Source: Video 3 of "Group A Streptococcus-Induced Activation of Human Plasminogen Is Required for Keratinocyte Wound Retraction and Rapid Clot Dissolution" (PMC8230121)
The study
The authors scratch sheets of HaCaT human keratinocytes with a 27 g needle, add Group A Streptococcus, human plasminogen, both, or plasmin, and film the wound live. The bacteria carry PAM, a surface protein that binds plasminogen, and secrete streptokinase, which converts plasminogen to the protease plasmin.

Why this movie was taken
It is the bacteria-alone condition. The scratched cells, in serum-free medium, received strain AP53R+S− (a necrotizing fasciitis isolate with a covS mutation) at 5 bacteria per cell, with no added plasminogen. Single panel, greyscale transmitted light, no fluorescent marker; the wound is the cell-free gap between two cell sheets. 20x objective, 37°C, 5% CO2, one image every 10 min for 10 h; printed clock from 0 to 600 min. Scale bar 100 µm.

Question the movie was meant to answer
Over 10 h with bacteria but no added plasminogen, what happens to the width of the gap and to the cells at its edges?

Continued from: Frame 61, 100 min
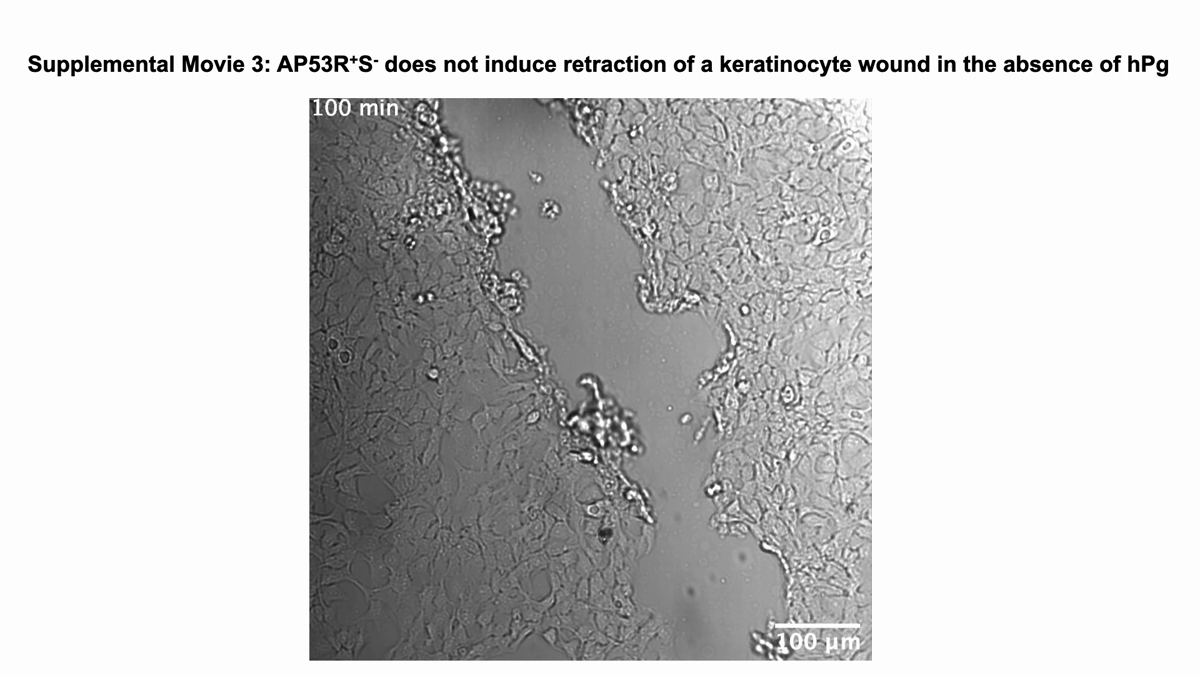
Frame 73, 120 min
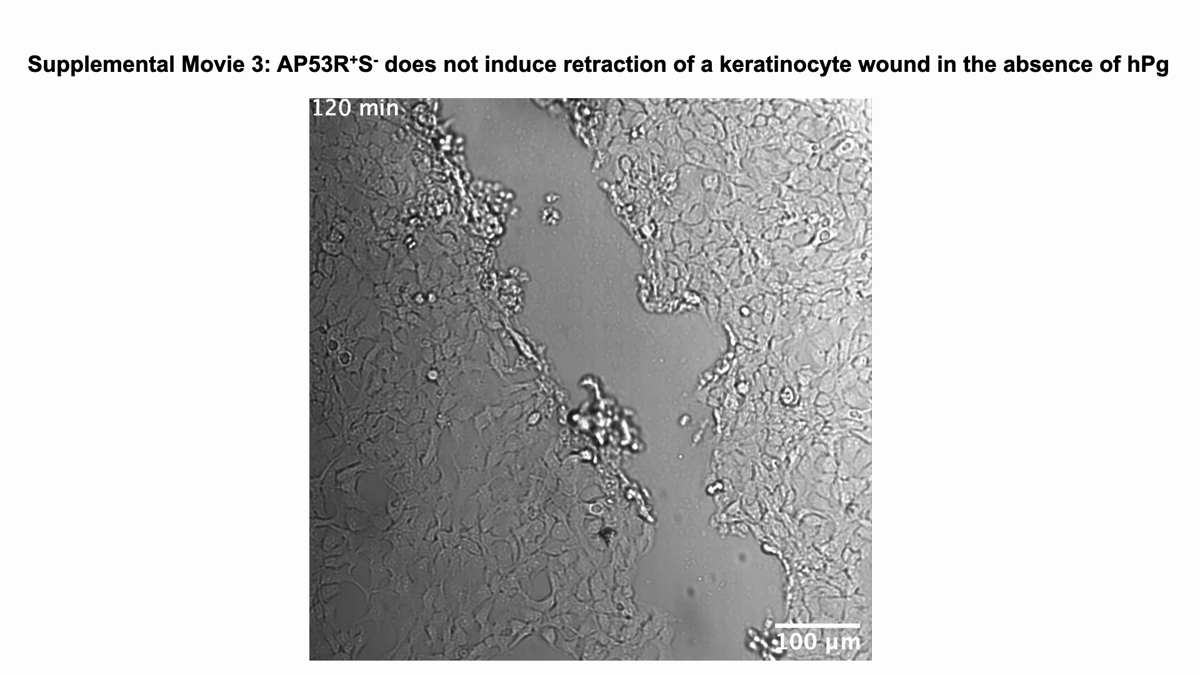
Both keratinocyte sheets stay anchored at two hours, and the cells behind the borders remain joined. Most of the border neither retracts nor spreads, but at the lower end of the largest heap's margin flat cells keep pushing a broad, thin front into the recess there. Protrusion is therefore possible in the presence of the bacteria, while bacterial suppression and ordinary migration lag both remain possible reasons for the stillness elsewhere.

The paired bodies behind the largest heap's margin persist as two similar, rounded cells about 14 µm apart. They do not break into further pieces, which favours the division suggested earlier, but neither daughter has visibly flattened. Daughters normally respread as they rebuild matrix adhesions, so recovery is either still under way or impaired. Farther along the same sheet, about level with the largest heap, a flat cell draws into a compact star by 110 min and looks beaded by 120 min, perhaps contracting or blebbing under stress; its neighbours do not follow.

In the gap, the small drifting body approaches the granular cluster, ending about 20 µm from its centre and nearly touching. The cluster itself shifts about 10 µm, so it is still not firmly attached.

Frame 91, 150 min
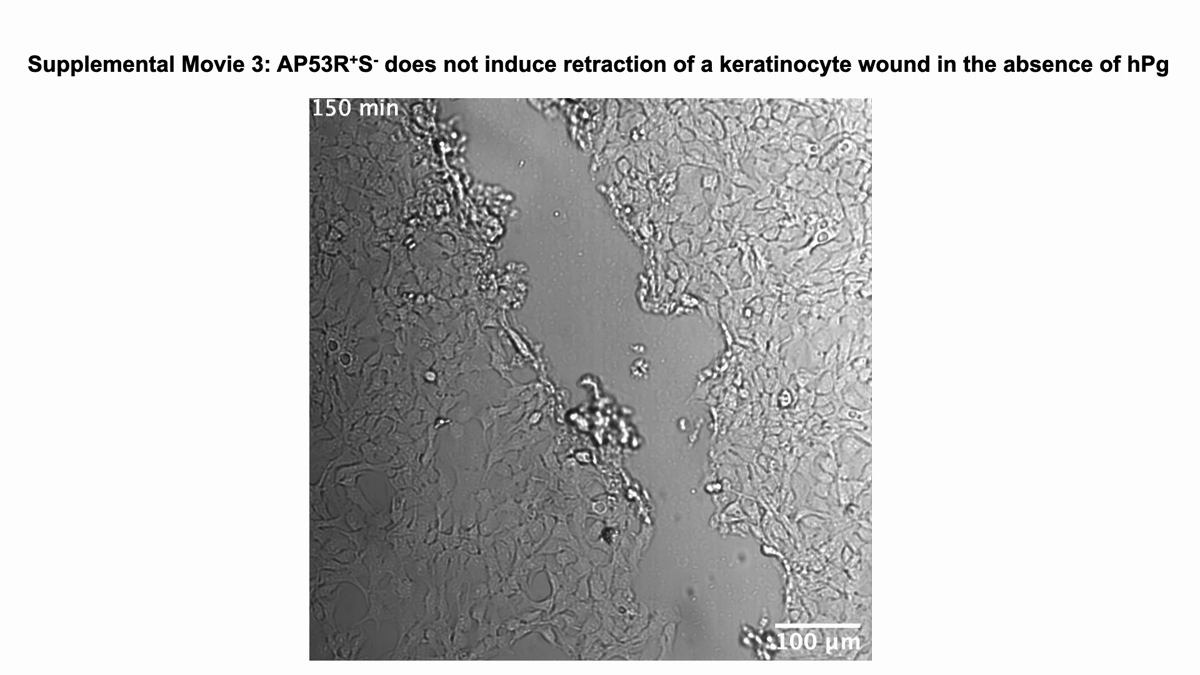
The keratinocytes at the lower end of the largest heap's margin are now spreading into the wound. A thin, broad front has filled the recess there, moving the border roughly 50-60 µm beyond its starting line. This looks like ordinary lamellipodial spreading, so bacteria without added plasminogen have not abolished protrusion. Elsewhere both margins neither retract nor advance, so their adhesions hold but closure is not coordinated.

Within the sheet, the paired cells proposed as daughters are less refractile and more irregular in outline, probably because they are starting to flatten and rebuild matrix contacts. They have not broken up, which further favours division over death. The star-shaped cell level with the largest heap is beaded and lobed by 130-140 min and a compact, refractile body by 150 min. It never forms a smooth sphere, so stress or early death is more likely than mitosis; its neighbours do not follow.

The granular cluster travels about 200 µm down the gap, roughly 55-80 µm every 10 min, confirming that it is unattached. Its small companion keeps pace, so the two are either weakly linked or carried together. Fine specks and short rods or chains are becoming more numerous in the gap, perhaps early bacterial multiplication.

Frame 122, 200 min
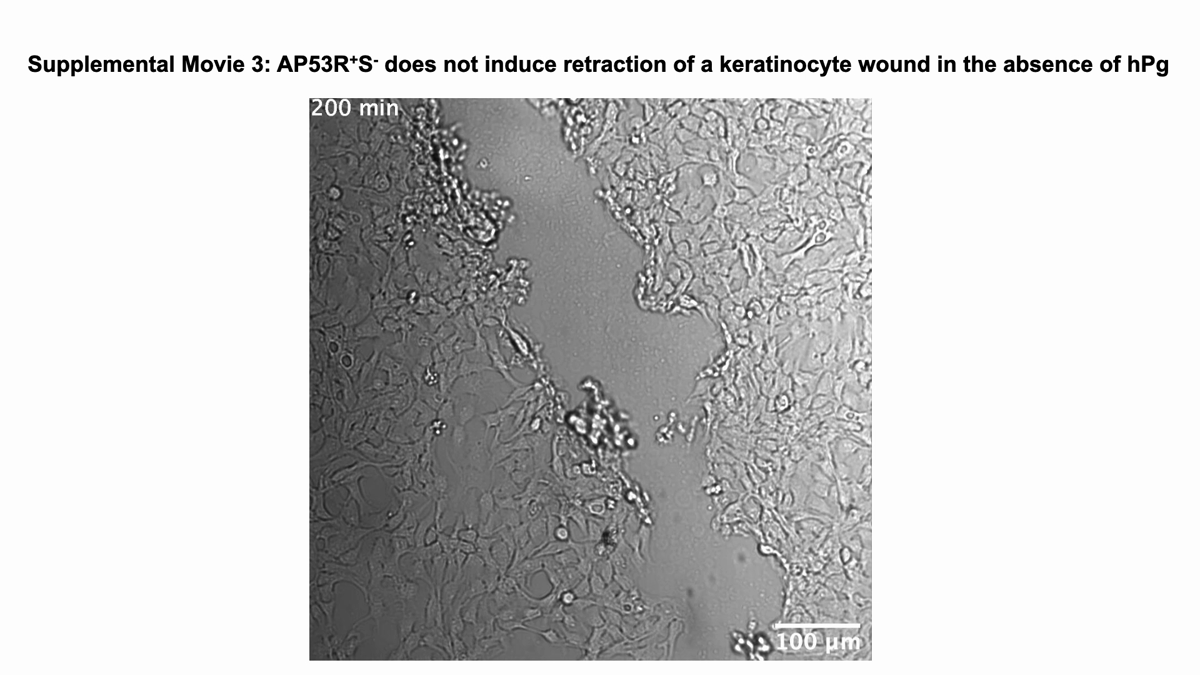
Two keratinocytes behind the largest heap's margin, about level with that heap, are probably dying while most neighbours stay in place. A smooth, round cell becomes a granular, lobed cluster by 170 min and stays so. The nearby star-shaped cell, lobed since about 130 min, remains a beaded cluster. Persistent multi-lobed blebbing without two equal daughters favours death over mitosis, though bacterial toxins, scratch damage and serum loss are all possible causes.

The flat cells beside them are drawing apart. Between these cells and the heap, a smooth space bounded by taut, curved edges has enlarged from the thin areas seen at 100-150 min. Hazy, nucleus-sized ovals remain inside it, so very thin cells or their remnants may still cover part of it. The borders do not peel back, and the lower end of this margin keeps its broad, thin front in the gap.

The granular cluster travels about 80 µm, then from 170 min lodges beside loose cells on the opposite margin, probably caught there rather than actively respreading. Specks in the gap have roughly doubled since 150 min and are about ten times as many as in the first hour. In the companion movie without bacteria the gap stays clear, so bacterial growth is the best explanation.

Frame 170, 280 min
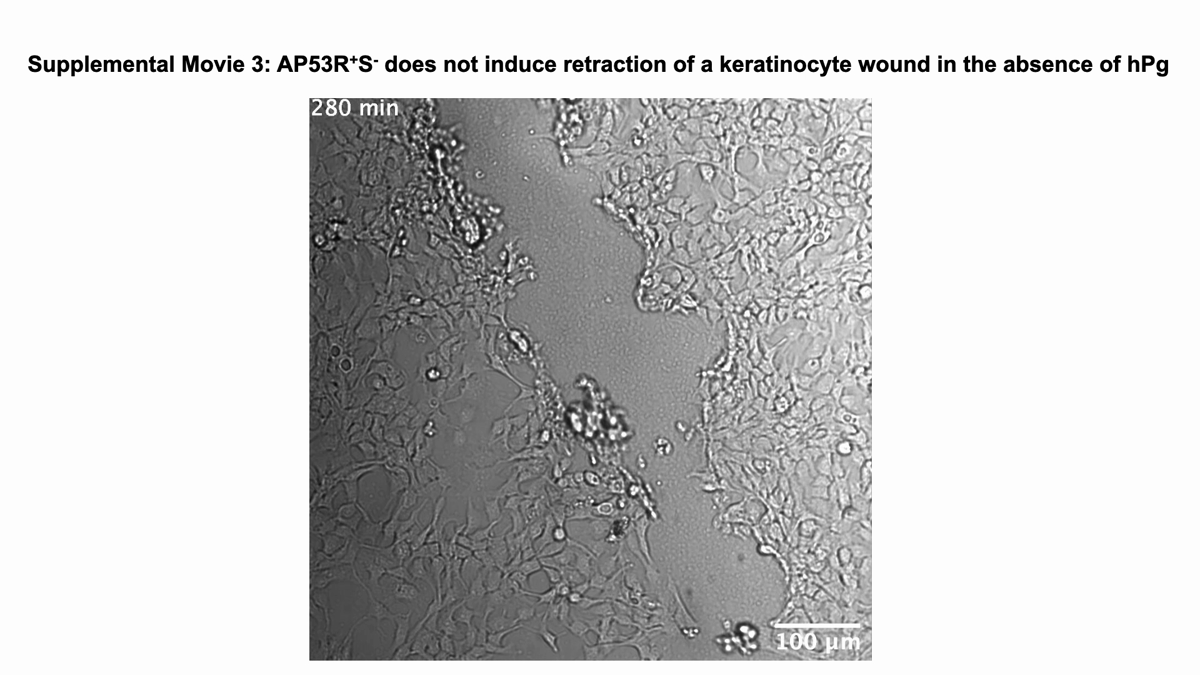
The keratinocytes are losing cohesion in patches, although neither margin peels back. Bare spaces open or enlarge within both sheets, especially behind the largest heap, as cells contract into narrower, spindle-like shapes still linked by thin processes. Cells also empty space by rounding: deep in the opposite sheet, level with the heap, a broad, flat cell contracts by 220 min and is a smooth sphere by 240 min, leaving its former area clear. Mitotic rounding or detachment under stress could do this.

At the top of the opposite margin, a notch opens beneath a rounded clump and strands still bridge to the sheet behind. At the lower end of the largest heap's margin, the thin front changes into slender spindle cells that reach slightly farther, so the gap there has narrowed to roughly 100 µm. Cells probably pull in while their remaining contacts anchor them, so the sheet perforates rather than peeling back.

Similar round spaces appear in the companion movie with plasminogen but no bacteria, so serum loss, scratch damage or sheet tension may suffice; bacteria could still add to them. The gap's specks keep thickening, as expected of bacterial growth. One cell called dying earlier condenses into a compact, bright body, which fits death, and the granular cluster shifts back into the gap.

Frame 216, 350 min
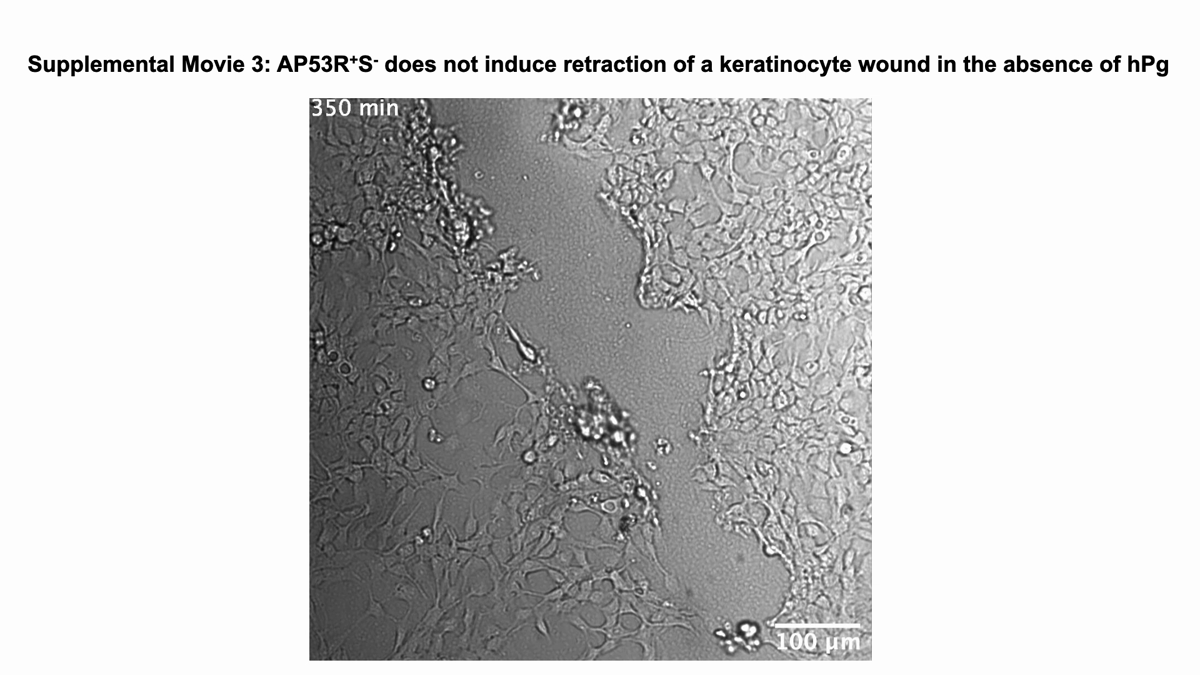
The keratinocytes keep reorganizing into a perforated network, yet the attached margins do not peel back. Behind the largest heap, the bare space persists and gains a smoother, concave upper edge spanned by stretched cells. Similar rounded openings become clearer near the lower end of this sheet. Such arcs probably form when actomyosin tension pulls cell edges taut between surviving adhesions, so contacts are being lost locally while enough anchors remain to prevent sheet-wide peeling.

The gap changes unevenly. Near the top of the largest heap's margin, the clump of loose cells compacts away from the gap, widening it locally by about 15-20 µm. At the lower end, thin processes reach toward the loose clump across the gap. Beside the gap, just above the largest heap, an oval cell draws out into a spindle by about 300-310 min and then holds that shape. It aligns with the border rather than advancing into the wound, so respreading or stretching by neighbours is more likely than closure. Near the top of the opposite margin, the clump's hanging strand shortens and flatter cells show beneath it, through contraction or respreading.

The gap's stippling grows a little denser and is now too crowded to count reliably, consistent with continued bacterial growth.

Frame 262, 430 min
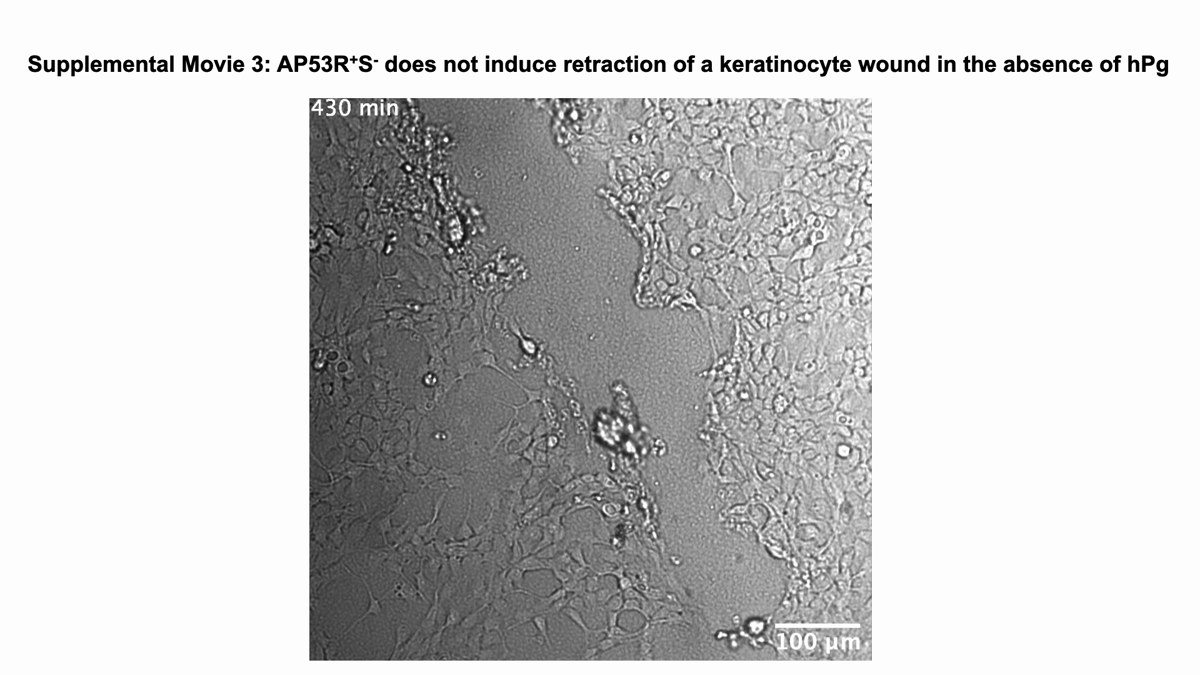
The margins still carry tension without peeling back, but the tissue behind them keeps thinning into stretched cells. On the margin opposite the largest heap, below the jutting corner, long thin processes become distinct by about 380 min and still bridge the recess at 430 min. They are probably retraction fibres or stretched cells, showing that contacts persist as cell bodies contract. The corner stays within a few µm of its earlier position, so the gap does not widen consistently.

The spindle cell above the largest heap holds its shape until about 410 min, then shortens into a rounder body with a thin tail by 430 min. Its earlier spread was therefore not stable; partial loss of matrix adhesion is likely. The heap compacts further: its sheet-facing side and hooked tip move roughly 30 µm toward the granular body, its front about half as far, while the granular body hardly moves and the beaded border strand beside it remains. The heap is thus pulling free of the border rather than drawing the sheet with it.

In the opposite sheet, the cell that rounded in the first hour changes from a body with two dark inclusions to a many-lobed, granular one by 380 min. It has not respread in over five hours, so slow death is probable. Starvation or bacterial toxins could explain it.

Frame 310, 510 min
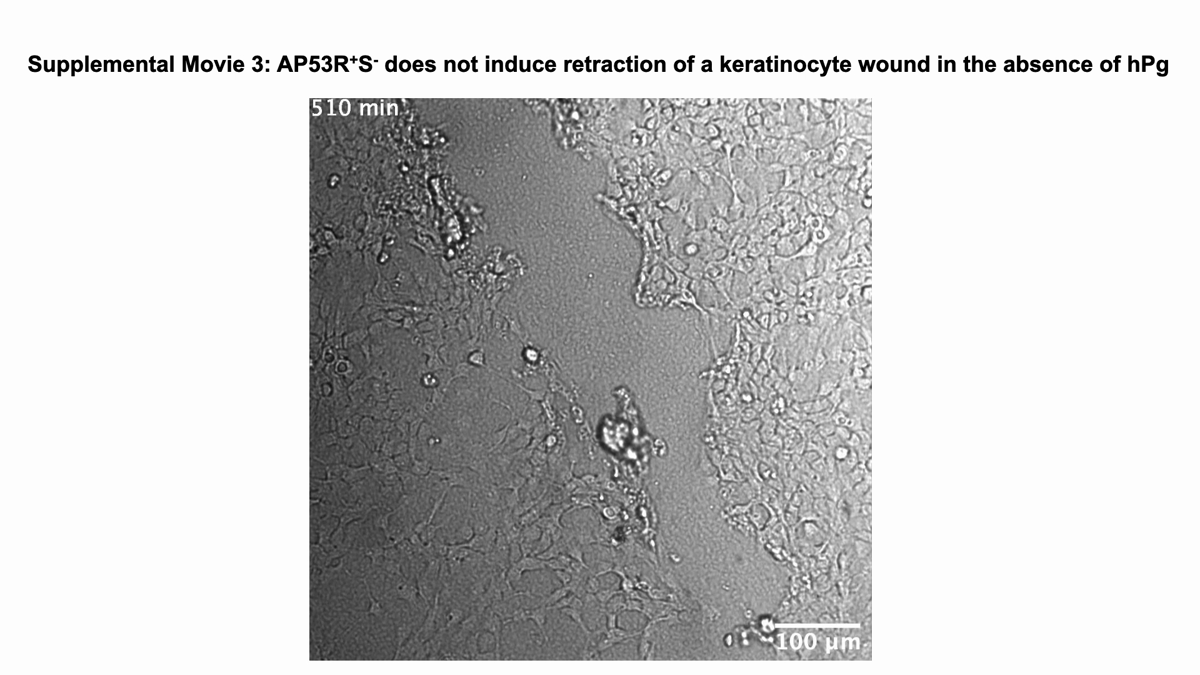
The margins still neither peel back nor close at 510 min: the jutting corner and its bridging processes hold, and no broad front enters the gap. Even after hours of stress, enough matrix adhesion survives to carry the borders' tension.

Individual keratinocytes keep losing their grip. The former spindle cell above the largest heap withdraws its remaining tail and is nearly round by about 480 min, staying at the border about 10 µm from its earlier position. This strengthens the case for progressive loss of matrix contacts, though it has not blebbed, so death is not shown. Nearby, at the edge of the bare space, a branched cell becomes a compact, angular body by 510 min as it withdraws its processes; stress contraction and rounding for mitosis would both look like this. In the opposite sheet, below the corner, the thin area behind the border loses its cell outlines and widens into a bare space.

Many cells behind the largest heap's margin show fainter outlines. Thinning, membrane damage by toxins, or a focus change could do this, but so could the growing layer of bacteria, since the speckled texture of the gap strengthens and now covers the bare spaces too. Without added plasminogen, the damage remains patchy rather than becoming sheet-wide retraction.

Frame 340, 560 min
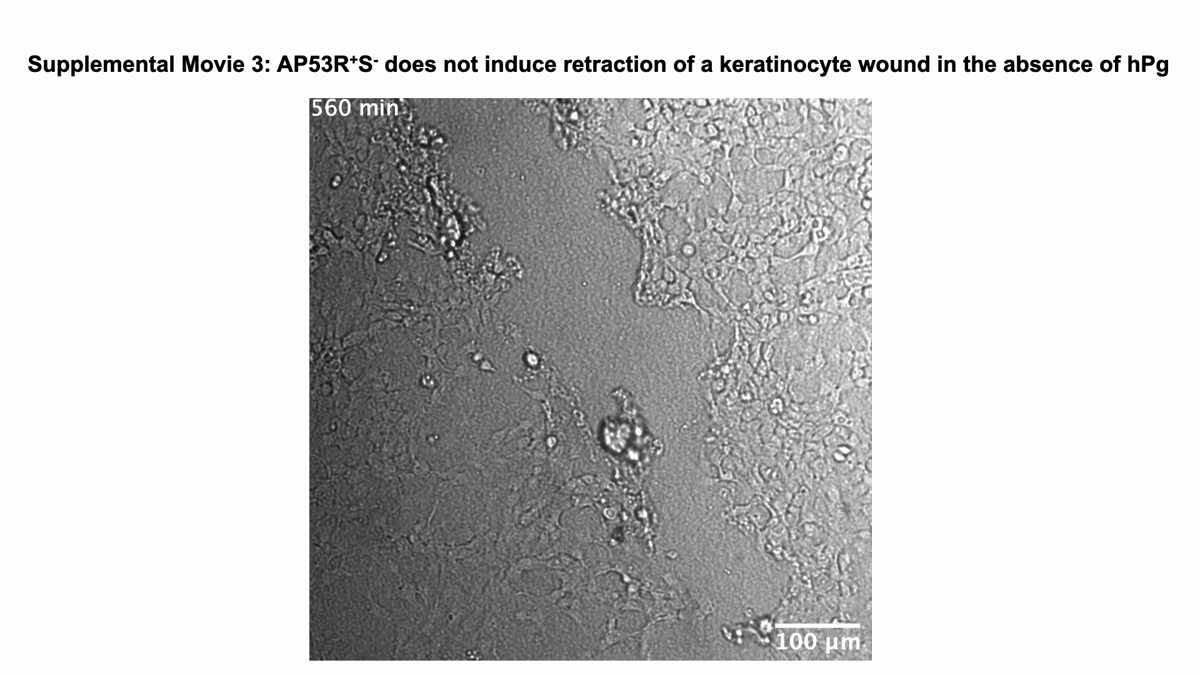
Two keratinocytes split in two, so even after nine hours with the bacteria some cells may still run the mitotic machinery. In the sheet opposite the largest heap, the cell that became a smooth sphere by 240 min stays round until about 520 min, is notched at 530 min and forms two similar bodies about 11 µm apart by 540 min. The symmetric split fits cytokinesis, but almost five hours of rounding is far longer than the median of about 50 min for mitosis in HeLa cells (PMC3180452). If this is division, it was strongly delayed; a late collapse of a dying cell is also possible. Neither half has flattened.

Across the gap, the compact, angular cell beside the bare space rounds up by about 540 min, splits by 550 min, and at 560 min is two bodies about 13 µm apart, one somewhat larger. Rounding followed by a split within 40 min of the angular stage fits ordinary mitosis well, though contraction and fragmentation cannot be excluded.

Both borders stay anchored, the jutting corner holds, and no broad lamellipodia appear. Cell outlines remain faint beneath the bacterial texture. Scattered damage and probable divisions therefore coexist, without sheet-wide retraction or closure.

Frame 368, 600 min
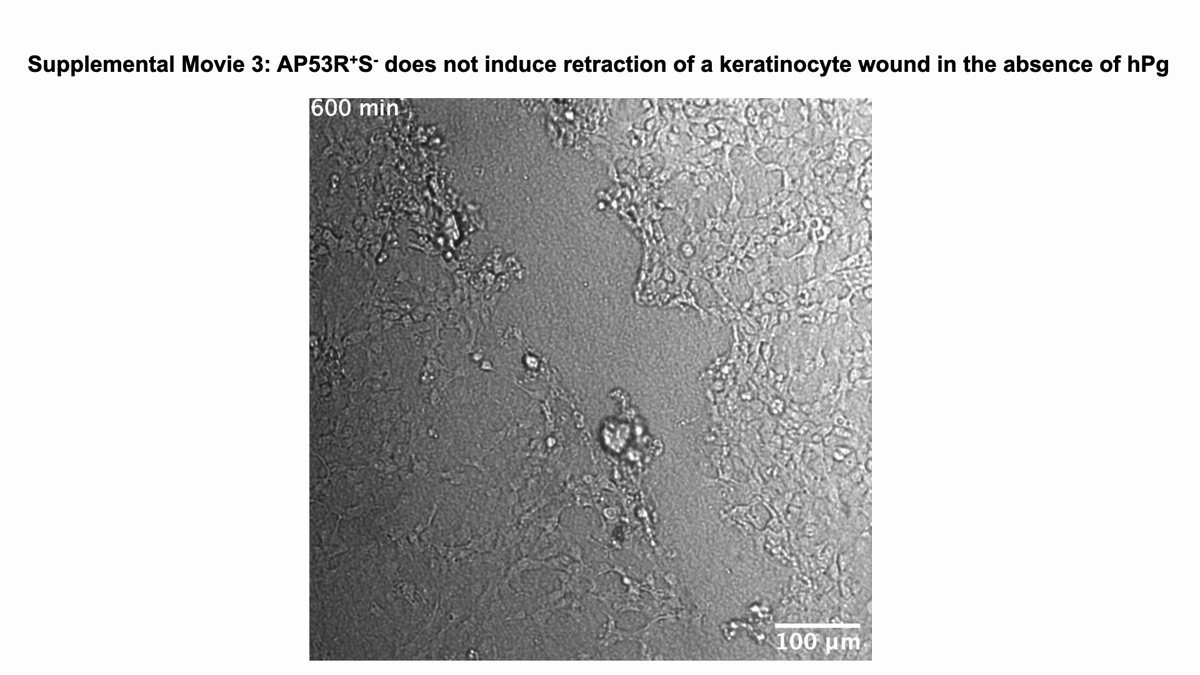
The sheet opposite the largest heap stays perforated to the end, yet its wound margin stays anchored. Behind that margin, below the jutting corner, the bare space already evident by about 510 min reaches roughly 100 µm across by 600 min, with a curved upper edge. The cells around it have probably lost local contacts and been pulled aside by actomyosin tension, while the strip bordering the wound still holds. The thin, bridging cells at the corner also persist.

Across the gap, the rounded former spindle cell becomes slightly more angular, perhaps shrinking or beginning to reattach. Beside the bare space, the two halves of the recently split cell stay apart as distinct bodies, which fits daughters better than continuing fragmentation. The other pair, deep in the opposite sheet, remains closely joined and slightly elongated without respreading. At the bottom of the opposite margin, the clump of rounded cells opens out from about 580 min and shifts some 15-20 µm along the gap, so its contacts are loosening.

Over 10 h, then, the gap neither widens consistently nor closes. Bacteria without added plasminogen coincide with patchy cohesion loss and scattered probable deaths, but not wound retraction. Similar spaces, rounding and failed closure in the companion movie without bacteria suggest that much of this reflects the culture conditions rather than infection.

